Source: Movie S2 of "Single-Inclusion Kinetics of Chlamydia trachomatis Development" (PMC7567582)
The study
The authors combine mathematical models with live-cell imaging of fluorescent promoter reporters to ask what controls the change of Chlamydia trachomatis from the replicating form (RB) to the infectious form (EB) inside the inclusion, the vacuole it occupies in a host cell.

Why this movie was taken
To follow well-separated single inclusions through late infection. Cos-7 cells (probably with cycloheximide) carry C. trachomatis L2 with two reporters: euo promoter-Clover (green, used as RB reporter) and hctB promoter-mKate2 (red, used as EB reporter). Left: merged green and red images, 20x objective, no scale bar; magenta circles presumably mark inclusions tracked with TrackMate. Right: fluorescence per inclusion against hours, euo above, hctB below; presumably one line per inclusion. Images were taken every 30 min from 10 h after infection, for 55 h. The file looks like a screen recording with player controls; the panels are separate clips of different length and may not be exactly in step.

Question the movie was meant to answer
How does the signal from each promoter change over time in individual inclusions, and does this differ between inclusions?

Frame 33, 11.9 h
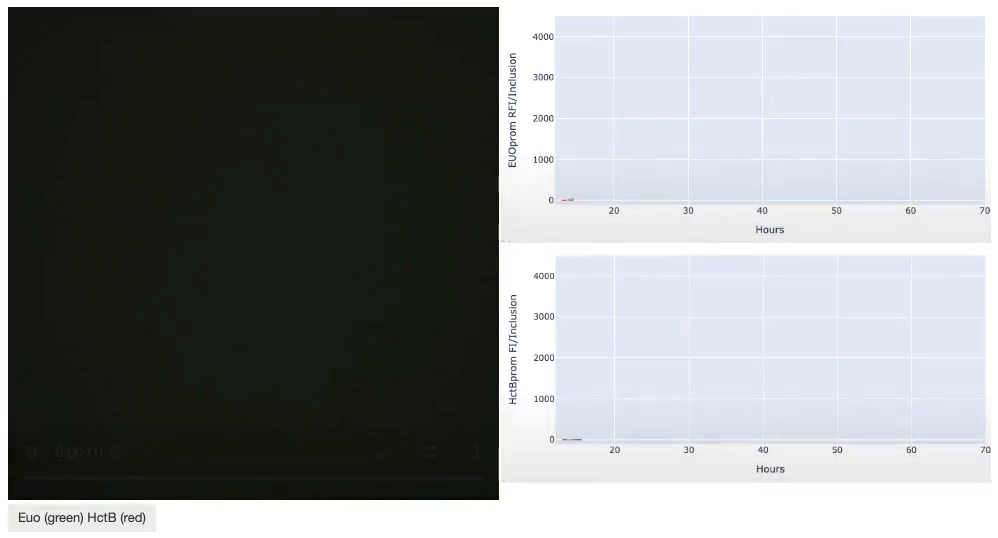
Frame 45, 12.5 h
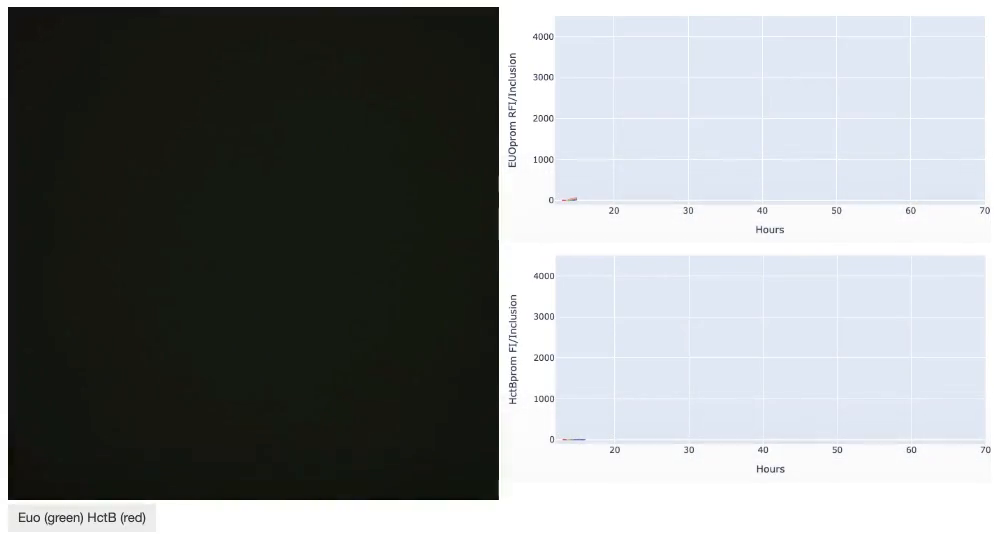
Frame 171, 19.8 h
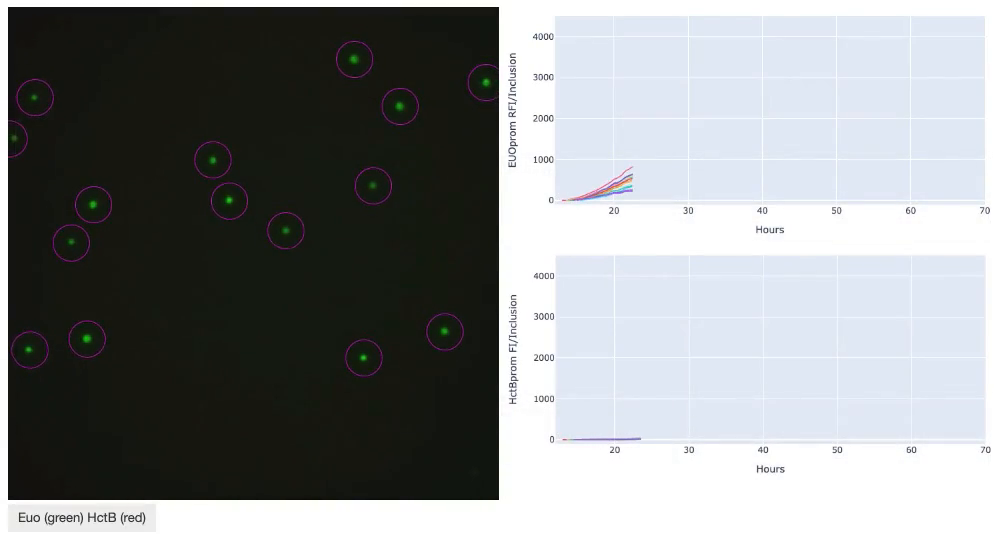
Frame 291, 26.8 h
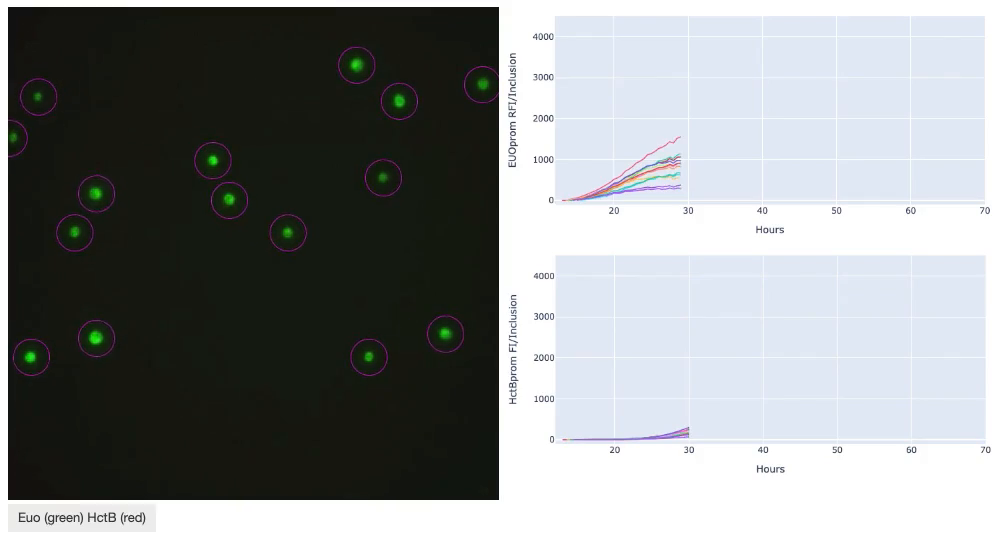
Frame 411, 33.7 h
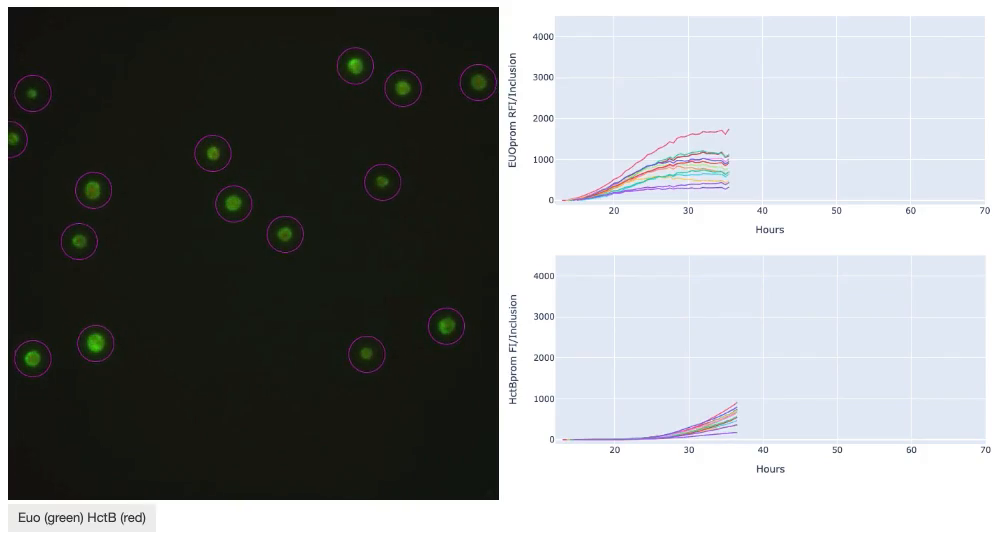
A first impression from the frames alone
EB-reporter onset is nearly synchronous although inclusions differ several-fold in RB signal. Frames: mKate2 traces leave baseline together at about 24 to 25 h on the plot, when Clover already spans roughly 300 to 1200 units. My measurement in the merged image put 12 of 13 inclusions within about 2.5 h of each other for reaching a tenth of their 40 to 47 h mKate2 level. Inference: RB crowding, inclusion size or nutrient depletion should make larger inclusions convert first. A schedule carried by each bacterium, such as a count of divisions or time since germination, would start conversion together and let RB number set only its rate. The single exception was early and dim, opposite to a crowding prediction. This is central to the study's question, so the pattern itself may not be new.

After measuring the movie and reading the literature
Infectious-form signal starts together regardless of inclusion brightness
In 11 of 13 Chlamydia inclusions the infectious-form reporter reached 20% of its later level within about 2 to 3 hours of one another, with no sign that brighter inclusions began sooner; two dim inclusions ran early, and the source paper already reports this uniform timing and argues it shows an internal programme.

What this movie cannot test comes first: it cannot separate a division count, elapsed time or a host clock, and Clover is not a count of RBs. Those tests need varied MOI or slowed division; the source paper did them.

Chlamydia replicates as RBs and later makes infectious EBs. The first reader saw the EB reporter (hctB-mKate2) begin almost together in inclusions whose RB reporter (euo-Clover) differed several-fold.

I tracked 13 inclusions with local background subtraction and two corrections for a green-dependent offset in red. In 11 of 13, mKate2 reached 20% of its own 40-47 h level within 1.8 h of one another (2.7 h with the simpler correction), while late level varied about 7-fold over all 13. Two dim inclusions, 17 and 19, led by about 1-3 h. The reader's details were too strong: at 10% the range is 4.3-5.6 h, and the joint lift-off on the plot is partly its 25-unit pixel.

The key test is whether inclusions with more RB signal begin earlier. They do not: -0.03 h per doubling of Clover at 20 h (95% CI -1.09 to 1.04), stable when any one inclusion is removed. A planted crowding effect of -2.3 h per doubling was detected in 292 of 300 simulations, or 221 of 300 if Clover is a poor proxy; an effect of -1 h in only 184 of 300. So strong crowding control is unlikely, weak control is not excluded. Results against simple independence: larger inclusions by area tended to be later at 30% (+0.99 h per doubling, CI 0.14 to 1.84), the opposite of crowding, and the 10% interval just reaches -2.04 h. mKate2 slope, by contrast, follows Clover plateau (rho 0.86): RB signal relates to rate.

In Movie S1 (hctA, 25 inclusions) timing is clustered (interquartile range 1.5 h) but one inclusion is near 33.5 h.

The source paper already reports very little variability in initiation, plots individual traces in Fig. 10A with common take-off and different slopes, and tests crowding by MOI and superinfection. Untreated cells start later and by eye less uniformly, so cycloheximide may sharpen synchrony. The nearest outside paper, PMC10134819, links euo plateau to hctB slope and suggests early maturation gives early, low-rate production; 2 of 13 fit, the rest show no such trend.

Verdict: real but looser than stated; consistent with the inference without deciding it; already in the source paper.

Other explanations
1. RB-number, crowding or shared-pool threshold. Predicts about one doubling time (2.0-3.1 h by Clover) earlier per doubling of RB signal (inference). Not seen at 20% (CI excludes -2); a planted effect of -2.3 is detected in 292 of 300 simulations but 221 of 300 with a poor proxy; the 10% interval just reaches -2.04. About 10%; a weak version is untested.
2. Detection floor only. Explains the joint lift-off on the linear plot, not the agreement at 20-30%, where planted shifts are recovered. About 10%.
3. Host or culture clock (cycloheximide, synchronised wells). Untreated traces in Fig. 10B start later and by eye are more staggered. Not separable in this movie. About 10% as main cause.
4. Early RB arrest gives early, low-rate conversion (for 17 and 19). Came out against as a general rule: Clover-arrest time does not track mKate2 timing (rho 0.12 at 20%, 0.26 at 30%; slightly negative without the two).

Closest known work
PMC7567582 (opened, source): same uniform onset and same inference, with MOI and superinfection tests. Nearest.
PMC10134819 (opened, passages): nearest outside paper; same group; euo plateau correlates with hctA and hctB slopes, and normalising to it collapses them; proposes that late maturation gives late EB production at a high rate and early maturation early production at a low rate. Differs in strains, some with unstable green reporter.
PMC5752669 (opened, passages): 3D EM; conversion does not appear to correlate with overall crowding; follows repeated division and RB size reduction. Fixed samples.
PMC12279117 (opened, passages): models favour intrinsic RB-size control. No live onset data in passages read.
Left as new: only the numerical per-inclusion test of timing against Clover level in 13 inclusions, a null that agrees with the paper.

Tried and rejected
Time to 10% as main measure: error up to about 2 h in the dimmest inclusions. Fixed thresholds and linear-plot lift-off: confounded by amplitude and by a 25-unit pixel. Log-scale onset below about 25 h: noise-dominated. Red t30 against Clover t30 (rho 0.75, p = 0.003): one of many tests, and Clover 80% arrest time gave rho 0.26, so not used as evidence. Area against t30 (p = 0.055 and 0.046 by rank): reported, not claimed. Crowding as the cause of 17 and 19: both are among the three dimmest at Clover plateau, opposite to its prediction.

